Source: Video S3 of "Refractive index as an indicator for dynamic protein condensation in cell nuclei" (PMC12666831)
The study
The authors use holo-tomographic microscopy, which maps refractive index (RI) without labels, alongside wide-field fluorescence to study ferritin-based protein condensates in nuclei of live cultured cells (U2-OS and HFF-1 were used; the line filmed here is not stated).

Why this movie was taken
It follows the two-component Corelet system through repeated photoactivation. Cells express ferritin fused to iLID and mCherry, and the FUS disordered region fused to EGFP and SspB; blue light (470 nm) links iLID to SspB. Left: RI map, false colour, blue (low) to red (high). Centre: both fluorescence channels overlaid (yellow where combined) on greyscale RI, with the analysis line, placed across two Corelet sites and a nucleolus. Right: intensity along that line, red Ft-mCherry, green FUS-GFP, grey/black RI; arbitrary 8-bit scale, position in pixels. Fluorescence can saturate. Horizontal blue bars on the graph mean 30 s of photoactivation immediately preceded that frame. Eleven frames, T0 to T10, over 16 min; frame intervals and a scale bar are not given.

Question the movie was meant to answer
How do the two fluorescence signals and the RI along the line each change over cycles of blue light and darkness?

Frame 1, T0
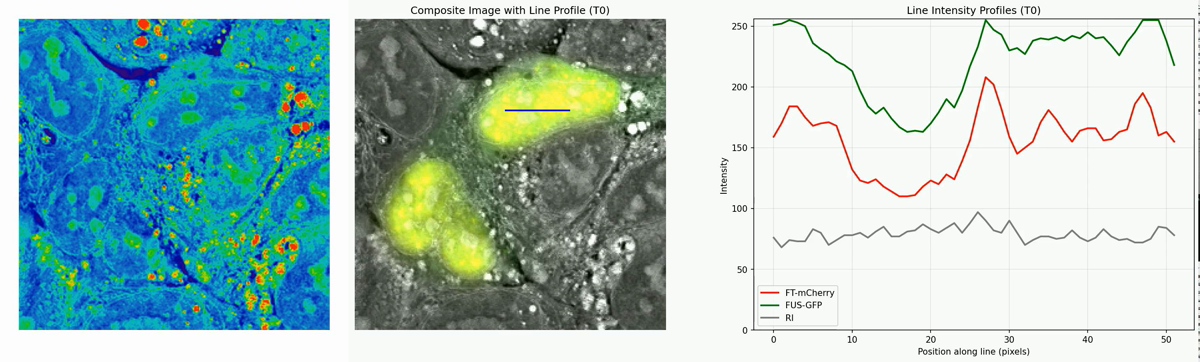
The cells carry a light-controlled condensate system in their nuclei. Ferritin self-assembles into a 24-subunit core, each subunit bearing iLID and mCherry, while the FUS disordered region carries EGFP and SspB. Blue light exposes the SspB-binding site on iLID, so each core gathers many FUS chains, whose weak mutual attractions can then drive phase separation. In darkness iLID lets go again, with a half-time of about 20 s in HeLa cells (PMC10393062), which should release FUS and let droplets dissolve. The experiment asks whether each component, and the local dry mass reported by RI, follows these cycles together.

At T0 no photoactivation is marked, and both components fill the expressing nuclei broadly, with only a faint FUS-GFP haze in the cytoplasm. Neighbouring nuclei lack visible label but show nucleoli by RI alone. Along the line, both proteins dip at about pixels 10 to 25, where the nucleolus partly excludes them, whereas RI stays nearly flat, around 70 to 95. Ft-mCherry is already uneven, peaking near pixels 27 and 47, and in both nuclei it is patchier than FUS-GFP. The authors first used a 10 s illumination to find responsive cells, so these patches could be remnants of that test, or simply uneven nucleoplasm. FUS-GFP touches the intensity ceiling in places, so further enrichment there could be hidden.

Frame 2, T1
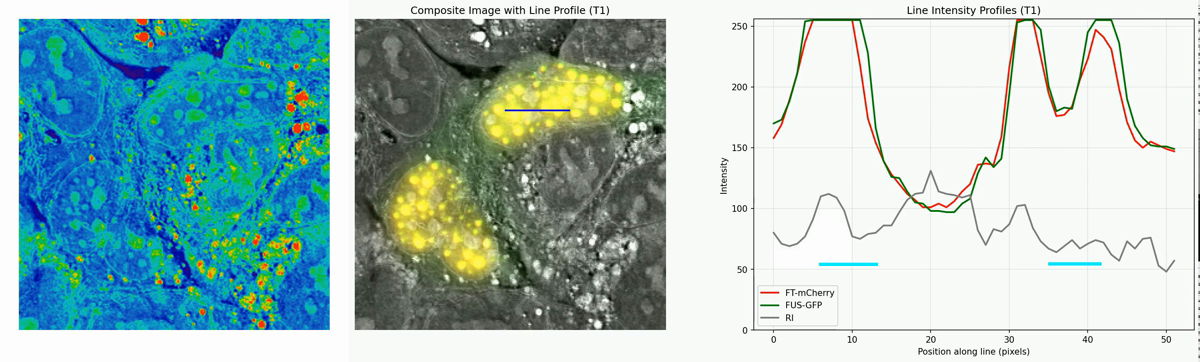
Thirty seconds of blue light has driven the nucleoplasm to phase-separate. iLID has captured FUS onto the ferritin cores, and both labelled nuclei now hold many round droplets, from under 1 to about 2.5 µm across, while unlabelled neighbours form none. Along the line, Ft-mCherry and FUS-GFP concentrate at the same places, near pixels 8, 32 and 42, mostly reaching the ceiling, so their true enrichment is hidden.

FUS-GFP falls between droplets, to about 150 at the line's far end. This fits recruitment from the dilute phase, but the average over each nucleus also falls by nearly a fifth while Ft-mCherry rises by about as much. Redistribution within the nucleus cannot account for that by itself; EGFP bleaching by the activating light, clipping in the brightest droplets or a change of imaging conditions must contribute, so the two signals are not a fixed measure of composition between T0 and T1.

RI now rises to about 110 and 103 at the first two droplets, consistent with locally greater dry mass, but not at the third, which may lie outside the RI focal plane. The nucleolus still excludes both proteins and reads highest in RI, about 130. Its rise from T0 probably reflects nuclear movement or refocusing, so small RI changes need caution.

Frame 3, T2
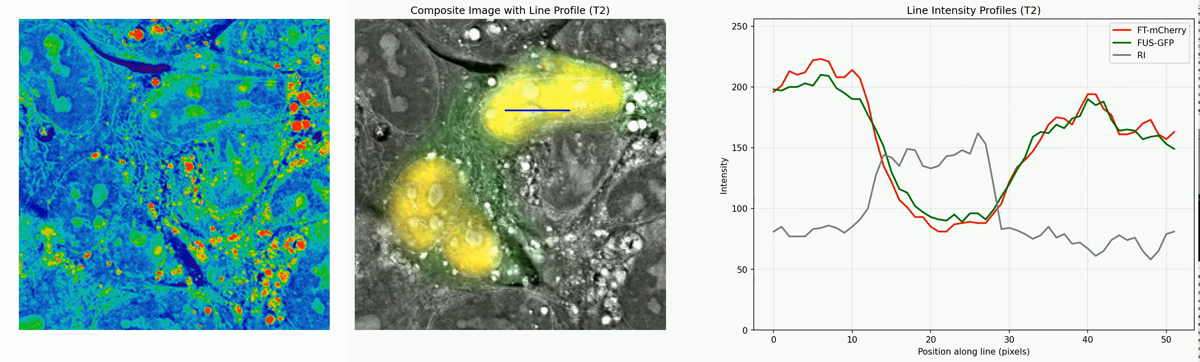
In darkness the condensates have dissolved, so they depend on continued light rather than maturing into a lasting state. Two minutes after T1, with no activation bar, the droplets in both labelled nuclei have given way to an almost even nucleoplasm, about as smooth as at T0, leaving nucleoli as the pale gaps. iLID has probably reverted and released FUS, so the ferritin cores lose the multivalency that held them together and both proteins diffuse away.

Along the line, Ft-mCherry and FUS-GFP fall from the ceiling together, to about 200 to 220 before the nucleolus and 160 to 195 beyond it. RI loses its bumps near pixels 8 and 32, returning to about 80, which strengthens the case that those bumps were condensate mass. Nucleolar RI instead reaches about 135 to 160 over a wider stretch, probably because the nucleus or focus shifted.

FUS-GFP does not return to its T0 level in either nucleus, although almost nothing is clipped now, so part of the earlier loss was real rather than hidden in droplets. Cytoplasmic FUS-GFP well away from the nuclei meanwhile brightens, by roughly 40 to 70% since T1. Some freed FUS has therefore probably left the nuclei, with EGFP bleaching also likely; the focus shift could add to the cytoplasmic haze.

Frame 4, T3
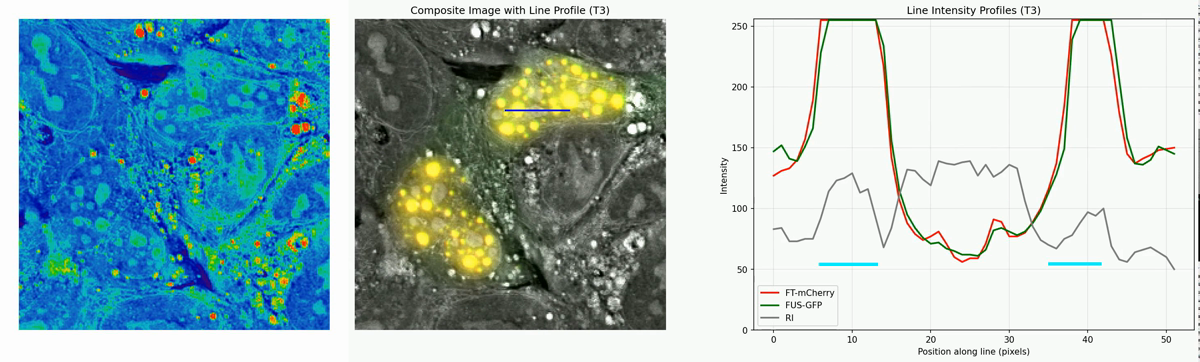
A second pulse of blue light rebuilds the condensates, so the dark interval left the components competent to bind again. iLID on the ferritin cores has presumably recaptured SspB-tagged FUS, and both labelled nuclei fill with round droplets lying outside the nucleoli, while unlabelled neighbours form none.

Along the line, Ft-mCherry and FUS-GFP both saturate near pixels 6 to 13 and 38 to 42. Between droplets they fall together, from about 200 to 130–150 before the nucleolus and more modestly beyond it. Unlike at T1, ferritin is clearly depleted too, supporting co-condensation from the dilute phase. The slight red–green offset is probably misregistration, not core–shell structure.

RI rises to about 125 at the first droplet, approaching the nucleolus's 120–140, and to nearly 100 at the second, consistent with added dry mass at both. Cytoplasmic FUS-GFP also dims, perhaps through nuclear recruitment or bleaching.

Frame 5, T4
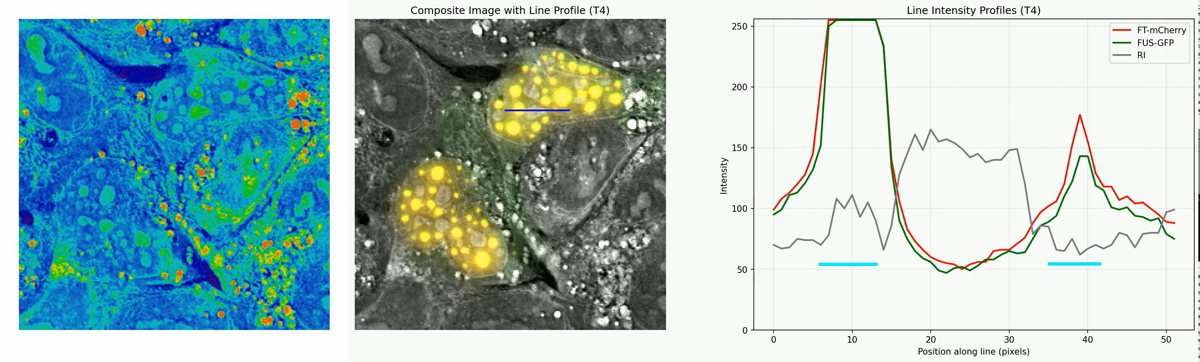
A third pulse of blue light leaves both nuclei full of round droplets, with more of the protein drawn out of the space between them. T4 comes two minutes after T3 and the marked 30 s pulse immediately precedes it, so there were probably about 90 s of darkness in between; the droplets may have loosened unseen and re-formed rather than persisting. Several big droplets stand at roughly the same places as before, so they either survived or rebuilt there.

The total number of droplets hardly changes, about 80 in the two nuclei in both frames. In the lower nucleus the crowd of small droplets beside the largest one has thinned, which could reflect local fusion, ripening or a different focal plane; no merger was caught.

Between droplets, Ft-mCherry and FUS-GFP fall together, from about 150 to 75–90 at the line's far end. That suggests further drainage of the dilute phase, though bleaching may contribute.

The first droplet remains saturated with RI at about 100–110. The second falls to about 175 for ferritin and 143 for FUS, without an RI bump, probably because it has shrunk or now lies just off the line or focal plane. Nucleolar RI rises to 140–165 as the first droplet's falls, which also hints at a focus shift rather than mass exchange.

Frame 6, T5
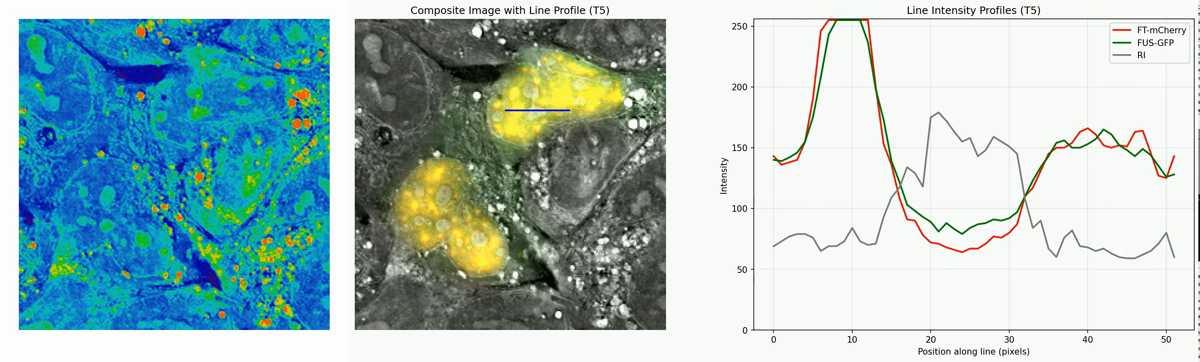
In darkness the condensates are coming apart, this time caught one minute after the light frame rather than two. Round droplets have become diffuse patches, the brightest largely where big droplets stood, so the components are spreading out from them. iLID has probably reverted. The remaining unevenness may reflect the shorter dark wait than at T2, or droplets that clear more slowly.

Outside the nucleolus, Ft-mCherry and FUS-GFP recover from about 75–100 to 125–150. This return to the dilute phase argues that the low levels at T4 were mostly reversible drainage, not bleaching. The first site still saturates but with broader shoulders; the second spreads into a plateau near 150–165.

FUS-GFP has evened out further than Ft-mCherry in both nuclei: its patchiness is about halved, while ferritin's falls by only about a third. Several remnants accordingly look rich in mCherry, and FUS-GFP now exceeds ferritin in the nucleolus (about 80–90 versus 65–75). Freed FUS probably diffuses faster and is excluded less than bulky 24-mers.

RI at the first site has already fallen to about 70–85, so dry-mass contrast fades while saturated fluorescence still hides its own decline.

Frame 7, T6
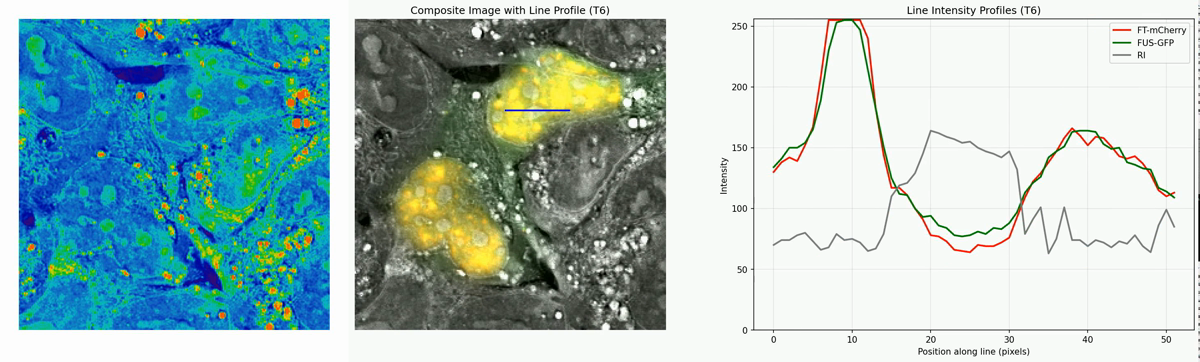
The remnants are barely clearing in continued darkness: two minutes after T4, with no activation bar at T6, diffuse patches persist where the big droplets stood. After the same two minutes at T2 the nucleoplasm was almost even, whereas ferritin is now clearly patchier than it was then, so dispersal really is slower or less complete than in the first cycle. Bulky ferritin cores may diffuse slowly through chromatin and larger patches take longer to disperse. The dark periods also differ in one respect: the T5 image was taken midway through this one, and its EGFP excitation could have briefly reactivated iLID.

At the second site, the uneven plateau has become one smooth hump, with Ft-mCherry and FUS-GFP both peaking near 165 and falling to about 110 at the line's end. Across the whole nuclei, however, FUS stays more evenly spread than ferritin, as at T5. The first site still saturates, though over a slightly narrower stretch.

RI there stays near 65–80 without a bump, so residual protein enrichment can persist without detectable dry-mass contrast, or the patch lies outside the RI plane. The nucleolus still excludes ferritin more than FUS.

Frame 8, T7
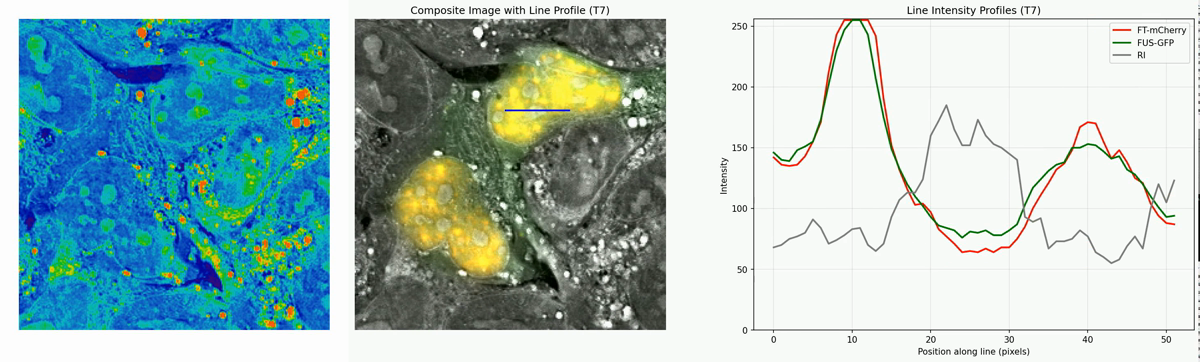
Clearing has stalled: three minutes after T4, with no activation bar at T7, diffuse patches persist in both labelled nuclei with the same contrast as at T6, and the nucleoplasm does not become even, as it did at T2. At the second site, the Ft-mCherry peak holds at about 170, while both proteins fall at the line's end from about 110 to about 90, the opposite of what spreading would produce, although slight nuclear movement could contribute.

The assemblies may therefore retain weak ferritin–FUS contacts, sustained by the imaging light now delivered every minute or by FUS self-association, or bulky ferritin cores may be held up by chromatin. FUS-GFP peaks slightly lower at this site, near 153, and extends further toward the nucleolus, but over whole nuclei neither protein becomes more or less patchy, so this is a local difference and no clear sign of further FUS release. Total FUS-GFP has held steady since T5, so the imaging exposures themselves cause little bleaching.

RI shows no bump at either site (about 65–90 and 55–80), while the first remains fluorescence-saturated. Nucleolar RI spikes to about 185, probably from focus or position.

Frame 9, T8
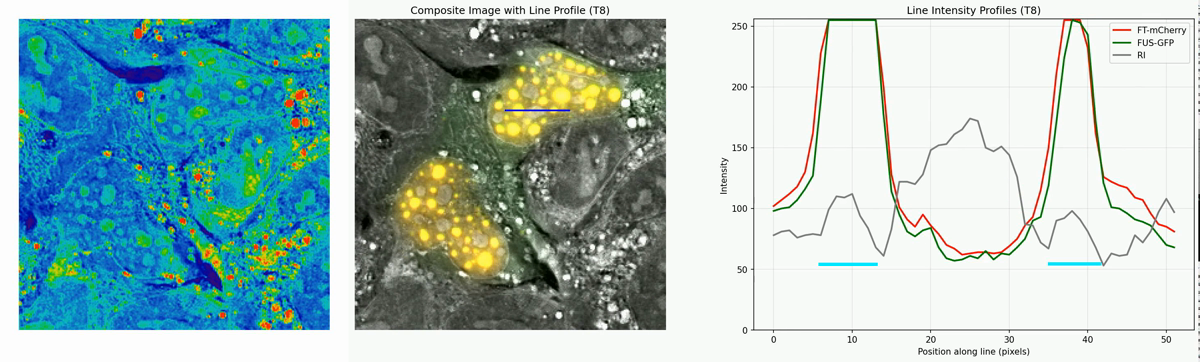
A fourth 30 s pulse of blue light re-condenses the system: iLID on the ferritin cores has presumably recaptured FUS, and the diffuse patches in both labelled nuclei give way to sharp, round droplets of mixed sizes. About 60% or more of the larger droplets form in the brightest fifth of the preceding nucleoplasm, so droplets return where patches lingered, probably because protein was already concentrated there. Along the line, both proteins saturate at both sites, and the second sharpens from a broad hump into a narrow peak.

FUS-GFP drains more than Ft-mCherry elsewhere. Beyond the second droplet it falls to about 85–100 while ferritin stays near 105–125, and in the nucleolus FUS drops from about 80 to 60 while ferritin holds near 65. Free FUS is probably drawn out of the nucleolus onto cores; the reversibility at T5 argues against bleaching alone.

RI bumps return at both sites (about 110 and 98), making added dry mass the likelier cause and weakening T6's suggestion that the first patch was merely out of plane.

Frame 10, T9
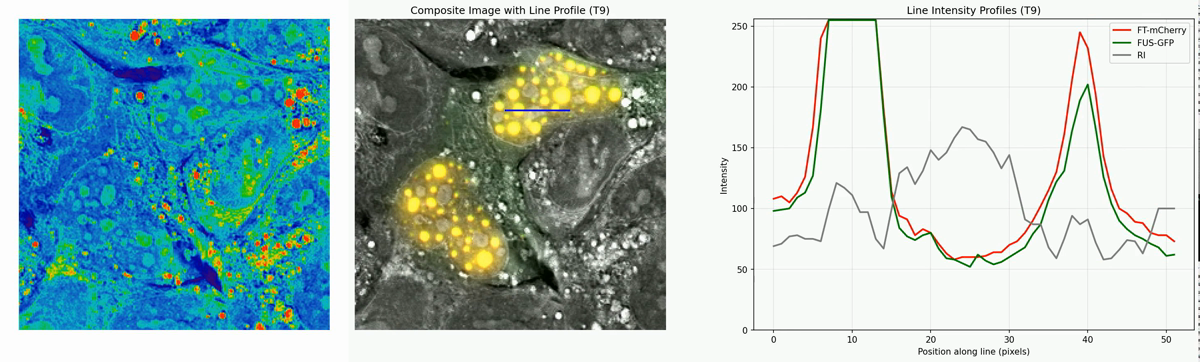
The condensates outlast the pulse and fuse. One minute after T8, with no activation bar, round, sharp-edged droplets remain in both labelled nuclei. In the upper nucleus, a large droplet, the lobe attached to it and a neighbour just below have become a single larger, nearly round droplet; in the lower nucleus, a big droplet has swollen and stretched where a small neighbour beside it disappeared. These are probably coalescence events, showing that the droplets are still liquid. In U2-OS cells FUS Corelets likewise coarsen by collision and fusion (PMC12254321). Elsewhere the small droplets are not obviously fewer.

The same one-minute wait was enough to blur the droplets at T5, and iLID's release half-time is about 20 s in HeLa cells (PMC10393062), so a short dark interval alone does not explain their survival. Imaging light keeping FUS bound, or an unmarked exposure, is possible.

Beyond the second droplet, Ft-mCherry falls from about 105–125 to 80–100 and FUS-GFP from 85–100 to 65–85. Dissolution should refill the dilute phase, as at T5, so the droplets are probably still draining it. The second droplet drops out of saturation, to about 245 for ferritin and 202 for FUS, without broad spreading. It may be losing material or moving off the line. RI bumps persist at both sites (about 120 and 94), so dry-mass contrast survives along with the droplets.

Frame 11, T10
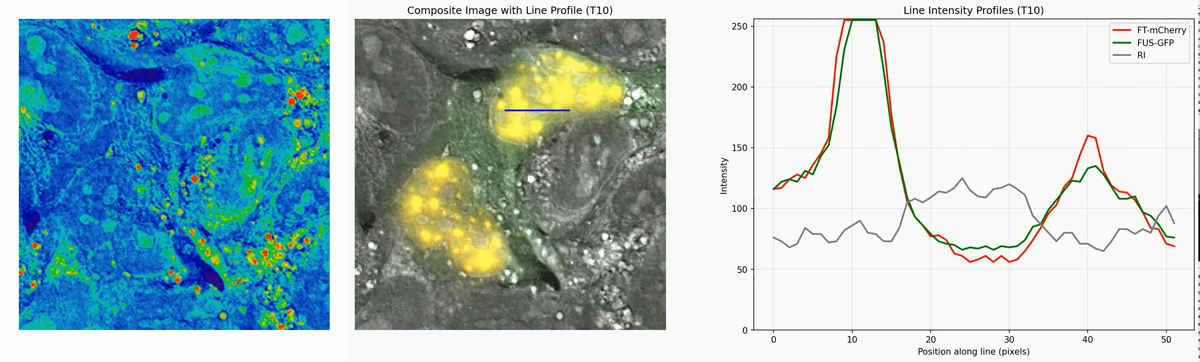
The condensates are now dissolving, with FUS apparently leaving ahead of ferritin. Three minutes after T9 and four after the last marked pulse, the sharp droplets have blurred into diffuse patches in both labelled nuclei. The droplets' survival at T9 was therefore not a lasting arrest. Yet the nuclei remain patchier than they were at T7, three minutes after a pulse, so this cycle disperses even less completely; droplets enlarged by fusion, or activation that continued past the marked pulse, could explain this.

FUS-GFP rises in the nucleolus from about 55 to 68 and at the line's far end from 62 to 76, while Ft-mCherry stays flat or falls slightly. Across both nuclei FUS patchiness drops by about a third, but ferritin's by less than a fifth. Cytoplasmic FUS-GFP also brightens slightly, and small remnants turn relatively mCherry-rich. This recovery argues that FUS was released, not mainly bleached; ferritin 24-mers probably lag because of their size.

The second site falls to about 160 for ferritin and 135 for FUS, with broader shoulders, while the first still saturates over a narrower stretch. RI bumps flatten to about 80–90 and 65–80, as expected from dispersing mass. Nucleolar RI also drops to 110–125, and RI reads lower across the field, unlabelled nuclei included, so a focus or scaling change contributes.

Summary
Each ferritin 24-mer displays many iLID sites; blue light lets them bind SspB-tagged FUS, and the resulting multivalent complexes can phase-separate. At T0 both proteins fill two nuclei broadly, partly excluded from nucleoli. Droplets fill these nuclei after blue light at T1, dissolve by T2 in darkness, and return at T3; unlabelled neighbours form none. After another pulse at T4 the droplets are about as numerous but the nucleoplasm is further drained. In darkness they loosen at T5, but diffuse patches persist through T6 and T7 rather than clearing as at T2. Blue light at T8 sharpens them into droplets, which survive and in places fuse by the dark frame T9 and blur by T10.

A companion recording of the same cells carries a clock: T0 to T4 are two minutes apart, T4 to T9 one minute apart, and T10 is at 16 min. Condensation is therefore light-dependent and repeatable, but later dissolution is incomplete: two minutes of darkness evened the nucleoplasm at T2 and did not at T6. Larger assemblies dispersing slowly, persisting contacts, or imaging light reactivating iLID could explain this. The behaviour also varies, since one dark minute blurred droplets at T5 but not at T9. Sampling is too coarse for rate constants.

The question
Partly answered. After light (T1, T3, T4, T8), ferritin and FUS concentrate at the same sites, usually to saturation, and deplete between them. In darkness they fall together at T2. At T5 to T7 and T10 the second site is weaker and broader than in fully condensed frames, while the first stays saturated, hiding its true change.

RI rises over a baseline near 70–80 to about 100–125 at the first site after light, and less consistently at the second (no bump at T4). Bumps fade at T2, T5 and T10 but persist at T9. The direction is clear on the line; amplitudes and kinetics are not, given saturation, movement and focus shifts.

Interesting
1. Condensates may leave positional memory: at T8 about 60–67% of the larger droplets form in the brightest fifth of the T7 nucleoplasm, against 20% by chance, and the first site stays saturated from T3 onward. Residual clusters or chromatin pockets could seed them. Fairly sure of recurrence, unsure of cause. Test with longer dark intervals, imaging mCherry alone to avoid reactivating iLID, and droplet tracking relative to chromatin.

2. FUS may leave before ferritin. In both nuclei FUS is smoother than ferritin in every dark frame from T5 to T7 and loses more of its patchiness by T10, when nucleolar FUS also rises. Small mobile chains escaping slow cores could explain this. Bleaching is an unlikely cause, since total FUS-GFP is steady from T5 to T7, but bleed-through and droplet saturation remain. Moderate confidence. Test with unsaturated ratio imaging and FRAP of each component.

3. Droplets reach RI below or near the nucleolus's despite saturated fluorescence, suggesting they remain solvent-rich, with modest dry mass; in HeLa cells, FUS-GFP stress granules likewise show RI similar to the surrounding cytoplasm (PMC8816383). Low to moderate confidence, because small droplets blur and focus drifts. Test with calibrated three-dimensional RI of large droplets, matched for focus, and absolute protein concentrations.

